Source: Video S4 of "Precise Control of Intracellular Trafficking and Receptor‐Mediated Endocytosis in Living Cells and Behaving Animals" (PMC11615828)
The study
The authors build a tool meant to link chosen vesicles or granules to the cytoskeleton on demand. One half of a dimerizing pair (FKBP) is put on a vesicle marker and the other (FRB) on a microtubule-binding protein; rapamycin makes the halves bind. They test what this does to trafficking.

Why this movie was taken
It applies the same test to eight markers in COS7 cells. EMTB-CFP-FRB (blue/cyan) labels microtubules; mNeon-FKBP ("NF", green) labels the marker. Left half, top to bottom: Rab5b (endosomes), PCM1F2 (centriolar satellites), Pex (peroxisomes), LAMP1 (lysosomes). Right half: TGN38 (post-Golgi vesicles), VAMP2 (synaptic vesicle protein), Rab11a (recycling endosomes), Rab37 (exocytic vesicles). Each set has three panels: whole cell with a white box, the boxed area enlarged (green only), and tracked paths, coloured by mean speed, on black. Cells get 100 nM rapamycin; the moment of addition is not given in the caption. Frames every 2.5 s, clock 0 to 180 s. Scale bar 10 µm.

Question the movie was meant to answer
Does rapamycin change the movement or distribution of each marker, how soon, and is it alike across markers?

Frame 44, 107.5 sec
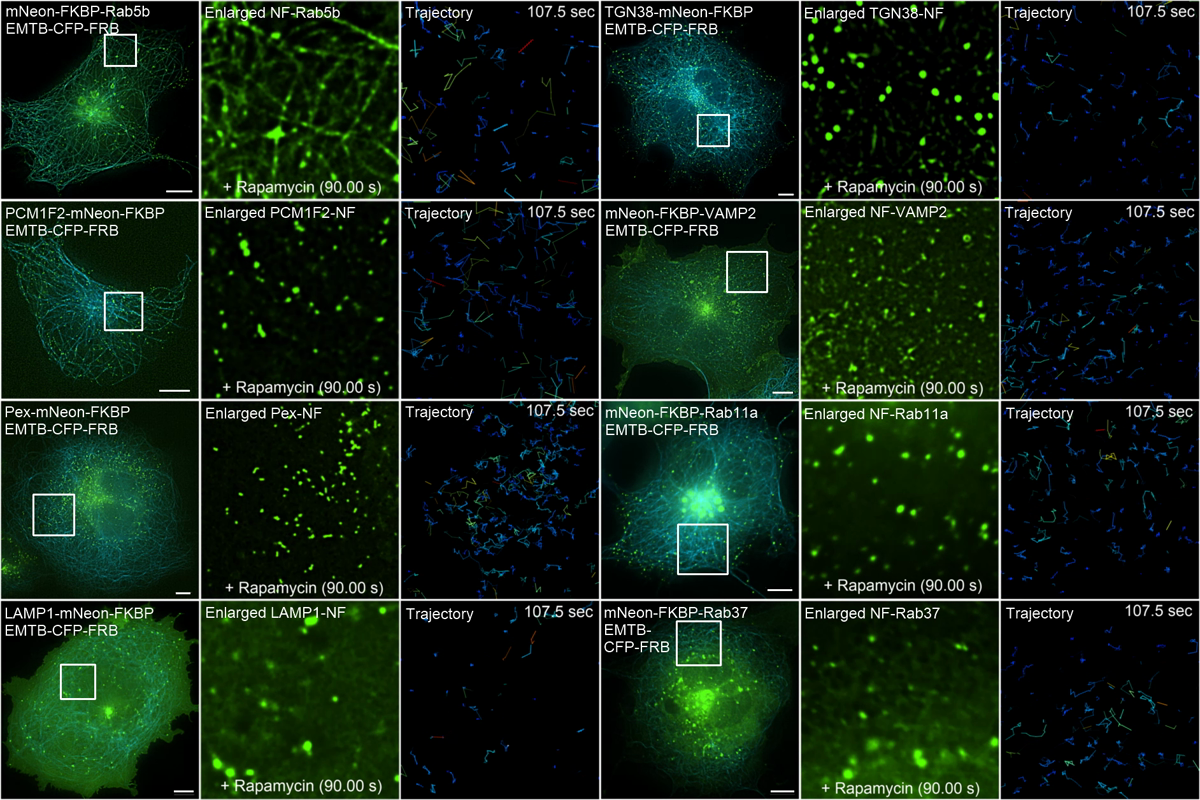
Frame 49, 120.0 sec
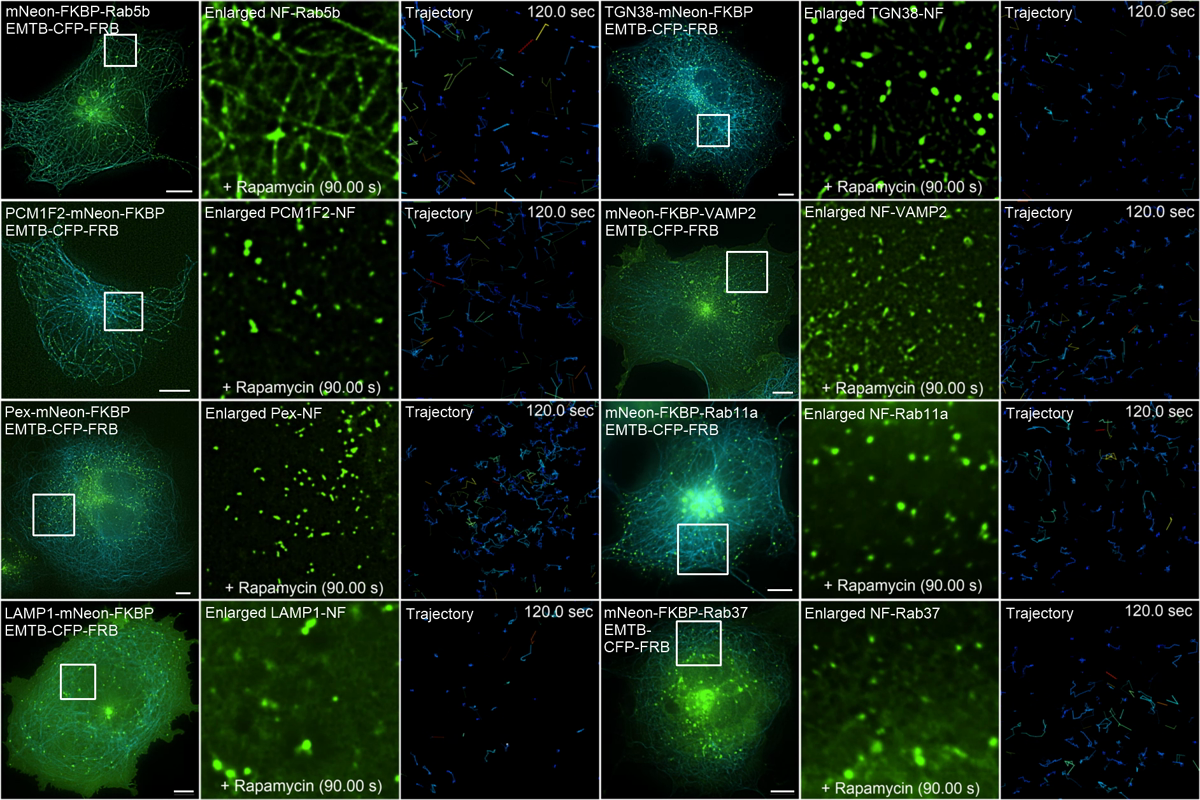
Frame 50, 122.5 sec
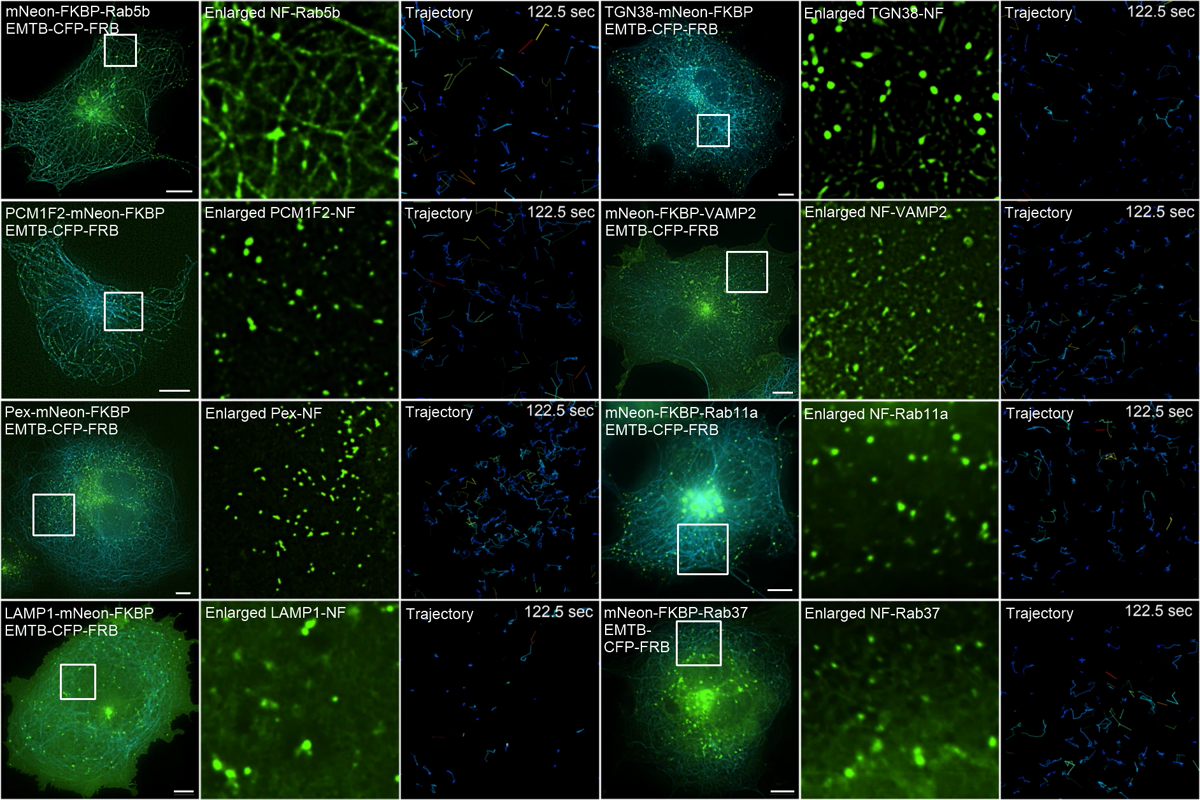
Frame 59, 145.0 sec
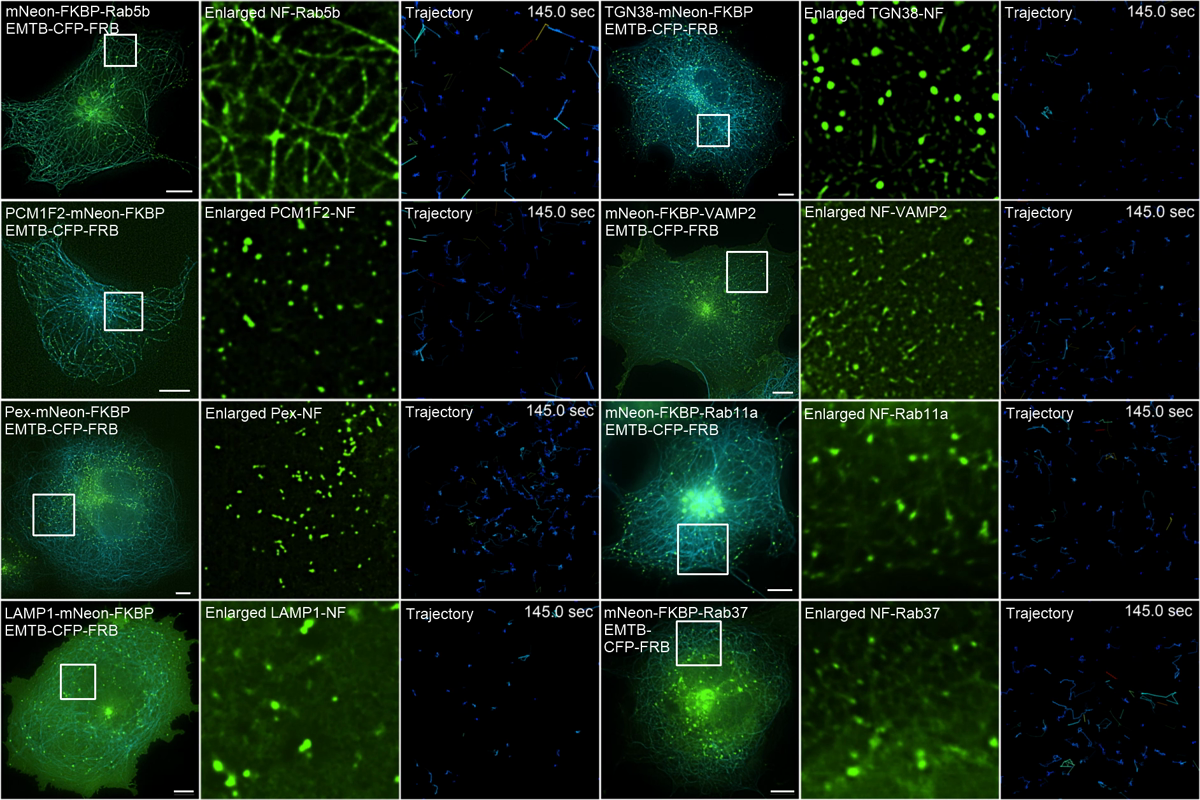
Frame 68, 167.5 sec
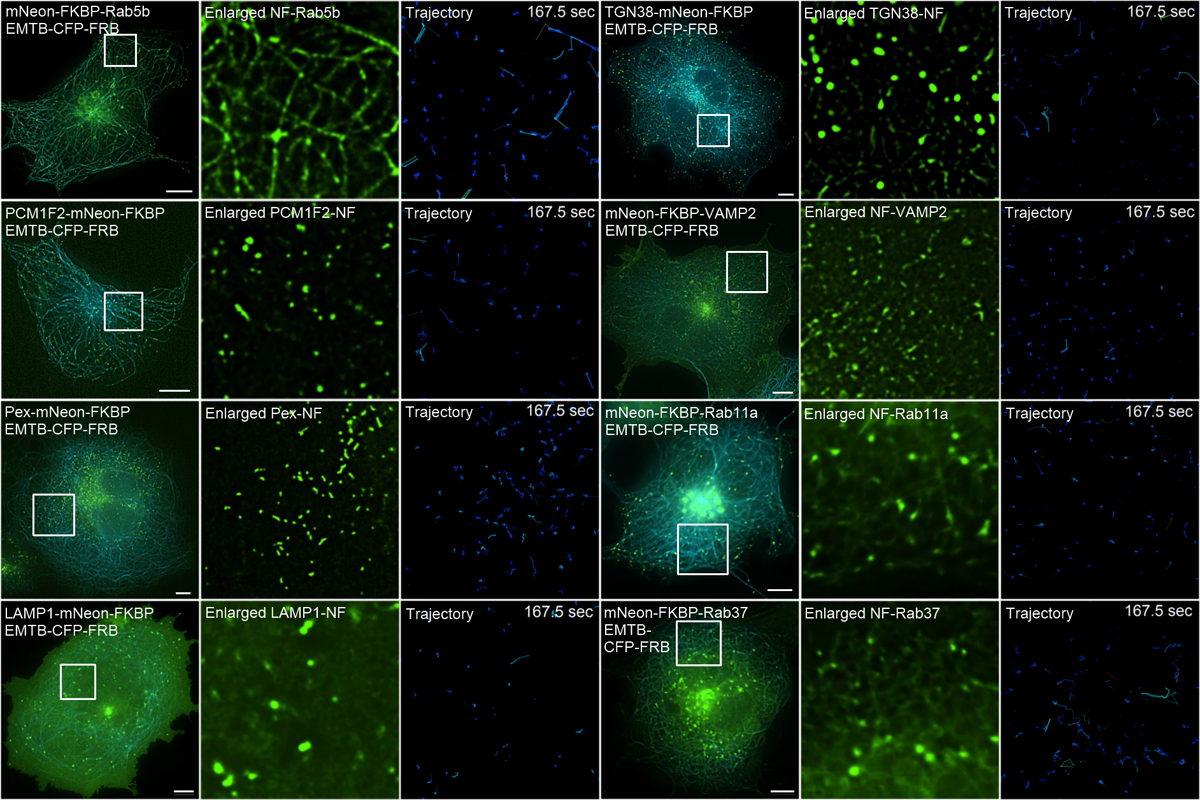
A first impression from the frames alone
Rab11a carriers stop before visible Rab11a fills the microtubules, so vesicle arrest and lattice filling are separate steps with their own delays. Seen: Rab11a puncta move as before until about 105 s and hold position by 110 to 120 s, still round in an even haze. Only from about 125 s does the haze break into streaks and the puncta gain short tails. Rab5b fills filaments within 10 s, and Rab37 forms strands only from about 130 s while some of its carriers keep moving. Known: Rabs cycle between membrane and cytosol, and one vesicle carries many Rab copies. Inference: a vesicle may need only a few FKBP-FRB bridges to stop, whereas visible filaments need most of the free pool to bind. Rab37 seems to show the reverse order, with strands but incomplete arrest, so one rate of drug entry per cell does not easily explain both. Different expression levels, free-pool sizes and drug arrival in separate cells remain alternatives.

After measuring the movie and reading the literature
Vesicles stop before their marker visibly coats microtubules
In three of six measured cells (one Rab11 cell and two Rab5b cells) vesicles stopped 10 to 16 seconds before the faint background label had half-finished forming visible lines; why is untested, and the simplest guess is that stopping a vesicle takes fewer links than lighting up a filament.

The tests that would decide the cause - two Rabs in one cell, calibrated expression, known drug arrival - cannot be run on these movies, and one comparison came out against generality: a TGN38 cell tethered through Tau (Video S8) shows no gap, -2.6 s [-12.5 to 6.6].

What is seen: rapamycin joins FKBP on a marker to FRB on microtubules. Vesicles stop, and the faint haze turns into lines. In 3 of 6 cells with both readouts usable, the midpoint of arrest precedes the midpoint of line formation: one Rab11a cell, gap 16.2 s [11.9-18.7], and two Rab5b cells, 10.6 s [7.3-14.4] and, in Video S19, 10.5 s [8.2-12.2]. VAMP2 is undecided. Rab37 gives 17 s by displacement but no usable midpoint by image correlation; the claimed reverse order is not supported.

In the Rab11a cell two arrest measures agree, 113.7 and 112.6 s, and CFP contrast changes by about 2%, so refocusing is unlikely. But tails and streaks are already visible at 115-120 s: the phases overlap. Other measures weaken the order: a background template rises earlier, a first-onset rule reverses Rab5b, and S19's arrest fit lies at its limit. The Rab11 result rests on one cell, since Rab11a in MDCK is tubular before drug.

The simplest explanation, untested, is one binding process with two thresholds: a vesicle stops after few bridges, while a visible filament needs more of a dim pool. At arrest midpoint only 3-15% of final line signal is present in these three cells. Late or ramped drug entry may contribute.

In the parts read (Fig. 1, Figs S3, S4, S13, Table S1 and keyword passages) the paper does not make this comparison. Figures S9, S15 and S17 were not opened, and S9, on tandem FRB, bears on bridge number. The paper does report that soluble FKBP binds with t1/2 4.9 s against 11.4 s for LAMP1 vesicles, the opposite order. That leaves room for a slower source in the Rab11 cell, such as tiny vesicles: TPD54, on vesicles that share Rab11a and Rab37, was captured with tau about 38-48 s (PMC7039206). Flat punctum intensity gives no sign of bulk transfer from bright puncta.

Fig. S4 appears to show this same cell labelled Rab11b, so the isoform is uncertain. What is new is only a within-cell order of 10-16 s in 3 of 6 cells; it does not establish two separate steps.

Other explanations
(1) Slow or late drug arrival (about 20% as the main cause): Rab11a arrest is 18 s later than in the main-movie Rab5b cell; pure lateness shifts both readouts and cannot make a 16 s gap, but a slow ramp plus different sensitivities can. Not tested. (2) Slower second supply, i.e. sub-resolution Rab11 vesicles in the haze, or Rab leaving membranes (about 20%): soluble FKBP binds in 4.9 s, so a freely diffusing pool should be early; tails grow late. Against: summed punctum intensity is flat from about 107 s to the end, so bulk transfer from bright puncta is not shown. (3) Deformation or tubulation of trapped carriers: aspect 1.18 to 1.51 late; could explain tails, not lines far from puncta. (4) Focus artefact (<10%): CFP contrast in the same cell changes about 2% while the line index rises about 80%. (5) Detection artefact, lines being harder to detect than arrest: this is close to the best explanation and cannot be separated from it here. (6) CFP bleed-through: unlikely, since microtubules are in CFP from the start and green lines come only after drug. A direct green/CFP overlap test was uninformative and, taken at face value, against: r fell from 0.11 before drug to 0.05 late (box about 50 px).

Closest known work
Nearest opened: PMC11615828 (source): same assay, arrest kinetics plus soluble-FKBP filling by FRET. Differs: arrest and filament formation are not compared within a Rab cell in the parts read. PMC7039206 (opened): rapamycin rerouting of FKBP-TPD54 to mitochondria; first seen at 6 s, tau about 38-48 s at 200 nM; haze is largely sub-resolution vesicles; Rab11a and Rab37 are among co-rerouted Rabs. Same: slow visible build-up of a hazy, vesicle-linked pool. Differs: mitochondria, no arrest readout. PMC13692045 (opened): trapping and motor-directed organelle movement, no such timing in passages read. PMC3641059 seen in search only. LEFT AS NEW: only the within-cell order and its size, 10-16 s, in 3 of 6 cells.

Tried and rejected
Template correlation of background with its late image: biased by stopped dim objects and by nearness in time; it gave less or no lag. Green/CFP overlap in the small box: r 0.11 before and 0.05 late in Rab11a, box detection faulty for several cells; discarded. Line index for TGN38, LAMP1, PCM1F2 and Pex: no clear onset, or changes with crowding. TGN38 intensity and CFP contrast wander. First->3 SD rule: fails where baseline is noisy and reverses Rab5b. Rab5b punctum counts rise from about 30 to about 115 as beaded filaments are detected; a higher threshold was used in a check. Rab5b 'haze falls' comparison withdrawn (mask effect). The remark that the gap scales with slowness is withdrawn: three cells are too few.

